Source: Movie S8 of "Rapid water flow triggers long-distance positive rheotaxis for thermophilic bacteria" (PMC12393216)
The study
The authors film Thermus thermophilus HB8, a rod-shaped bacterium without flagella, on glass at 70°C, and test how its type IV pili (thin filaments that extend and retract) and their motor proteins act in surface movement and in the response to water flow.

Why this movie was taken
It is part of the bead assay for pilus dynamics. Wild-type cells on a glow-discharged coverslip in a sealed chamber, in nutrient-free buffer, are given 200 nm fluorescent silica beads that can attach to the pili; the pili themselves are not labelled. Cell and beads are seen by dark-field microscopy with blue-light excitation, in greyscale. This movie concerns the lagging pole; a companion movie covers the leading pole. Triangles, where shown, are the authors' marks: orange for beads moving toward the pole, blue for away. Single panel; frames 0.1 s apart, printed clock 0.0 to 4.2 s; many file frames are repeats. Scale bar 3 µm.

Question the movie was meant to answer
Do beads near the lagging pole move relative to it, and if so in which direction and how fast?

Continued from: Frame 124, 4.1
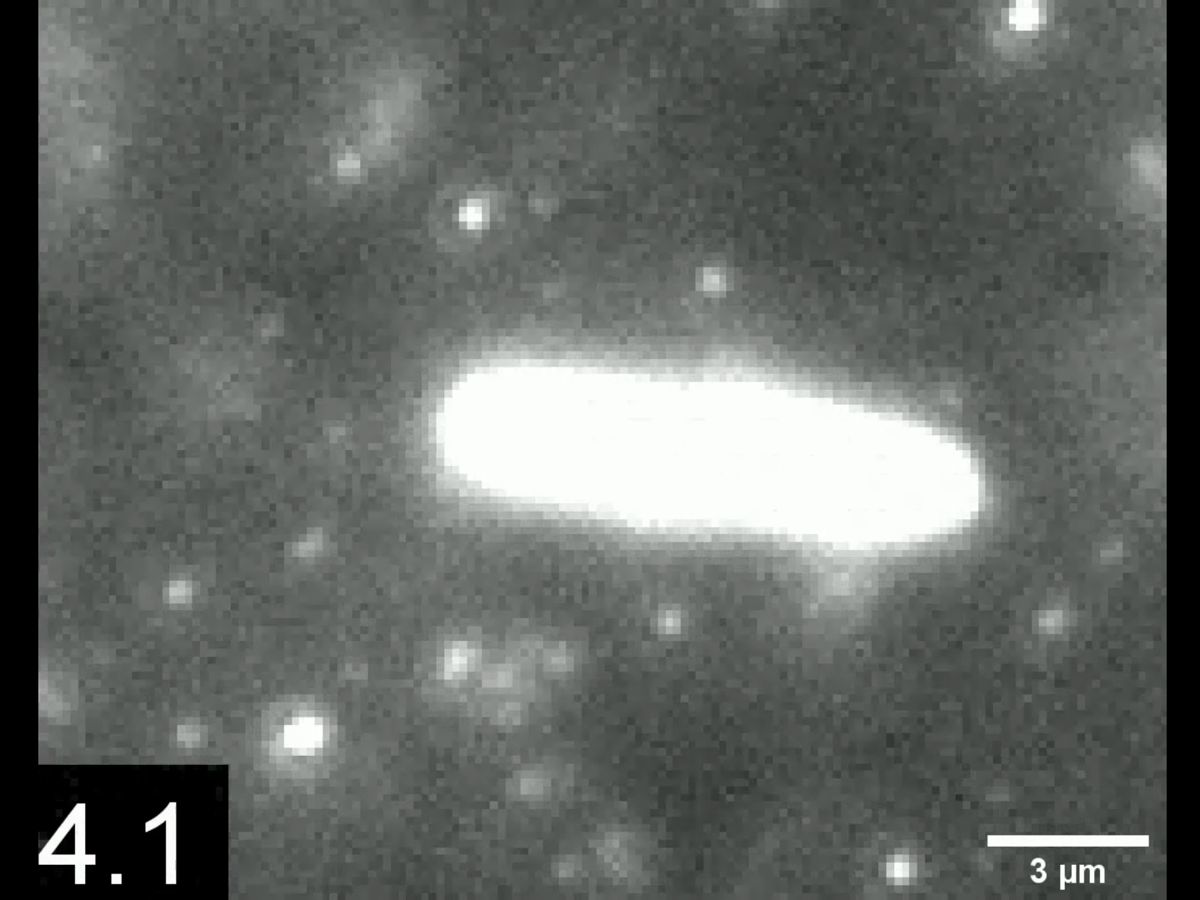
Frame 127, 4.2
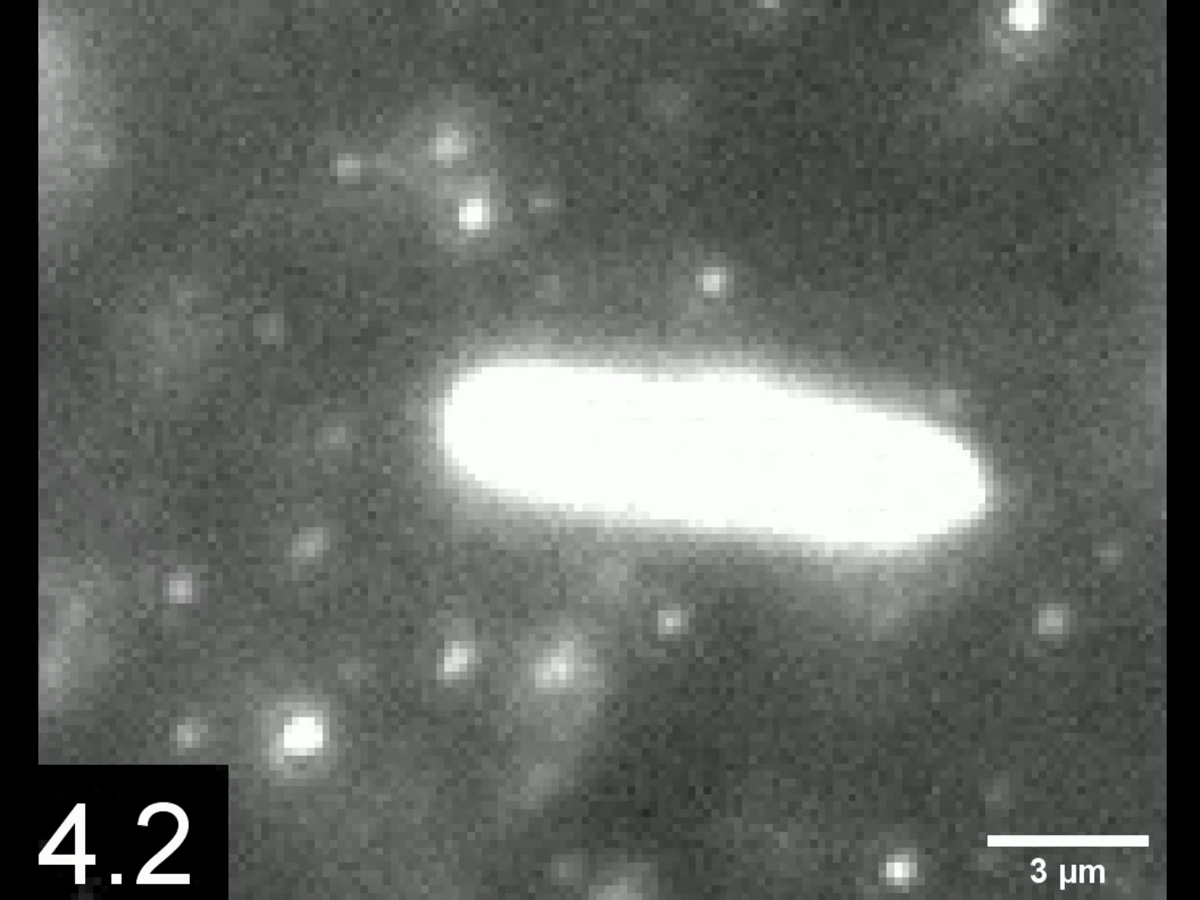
The cell shows no new pilus event at its lagging pole in this last 0.1 s. Both ends shift forward by about 0.1 µm or less, which is near the measurement limit but consistent with the earlier crawl, and no bead closes on the rear tip or leaves it.

The surrounding beads give a useful contrast with the captures. The loose group beside the rear flank rearranges within one frame, and the blur near the leading pole's flank shifts almost 1 µm and spreads, as free beads drifting in and out of focus would. One sharp bead at the edge of the rear group has held the same place since the start, so it is bound to the glass and is not part of the loose group. Single jumps of this size therefore say little about pili. The retraction case still rests on sustained approach over several frames, strongest for the second bead, and extension at this pole remains unshown.

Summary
Thermus thermophilus* has no flagella and crawls with type IV pili, which in such systems generally extend by adding pilin at the base and retract by removing it. The pili are unseen here, so beads stand in for them. Over 4.2 s the intact, roughly 10 µm rod advances nearly 3 µm past glass-bound beads, about 0.7 µm/s with a brief stall near 2.0, while turning 8–9° and drifting sideways. Anchored pili near the leading pole are the probable source of traction. At the lagging pole, one bead closes in from 0.8 and rests against the envelope by about 1.4–1.6. A second, marked from 1.4, comes from about 5 µm away and reaches the pole's shoulder by 2.9. Near 2.1 a bead also reaches the leading pole, moving rearward past the glass. Retracting pili probably carried these beads. After 3.1 crawling continues without another clear capture, and no bead convincingly leaves either pole.

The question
Largely answered. Two beads move toward the lagging pole, though it is moving away from them, at roughly 2–3 µm/s relative to it. The first goes from about 1.8 µm from the tip at 0.8 to 1.0 µm at 1.2, then onto the shoulder; the second from 4.8 µm at 1.4 to 1.1 µm at 2.8. The best evidence is 1.7–2.8, when the second bead closes from about 4.2 to 1.1 µm at an average 2.7 µm/s, in steps under 0.7 µm and without measurably receding; a free 200 nm bead should wander more than that. Pilus retraction is the likeliest cause, and earlier bead measurements in this species gave about 3 µm/s for retraction and 1 µm/s for extension [PMC12024867]. The pili are unlabelled, both beads jump about 1.5 µm sideways early on, and free beads wander nearby, so identity swaps are not excluded, nor is diffusion for the first bead. Outward movement is not shown: the authors mark none here, although they do in the leading-pole movie, and widening gaps to glass-bound beads reflect crawling. Two events give only approximate speeds.

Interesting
First, both poles may retract pili at once: the leading-pole bead arrives near 2.1 while the second rear bead is approaching. Direction could then depend on which pili grip the glass rather than which motors run. My confidence is moderate to low, with one overlap. Labelled pili with surface-contact imaging, compared with retraction-motor mutants, would test it.

Second, the beads move several times faster than the cell crawls. Pili holding loose beads may retract almost unloaded, while crawling pili work against adhesion or opposing pili; a similar gap has been read as many pili acting together [PMC12024867]. The difference is fairly clear, its cause uncertain. Optical-trap measurements of retraction speed against force, and crawling on less adhesive glass, would separate these.

Third, the cell turns and slips sideways as it advances, and the second bead arrives at the pole's shoulder. Pilus bases spread around the pole could pull off-axis. The turning is clear, the explanation speculative. Mapping tagged pilus machines while tracking cell orientation would test it.

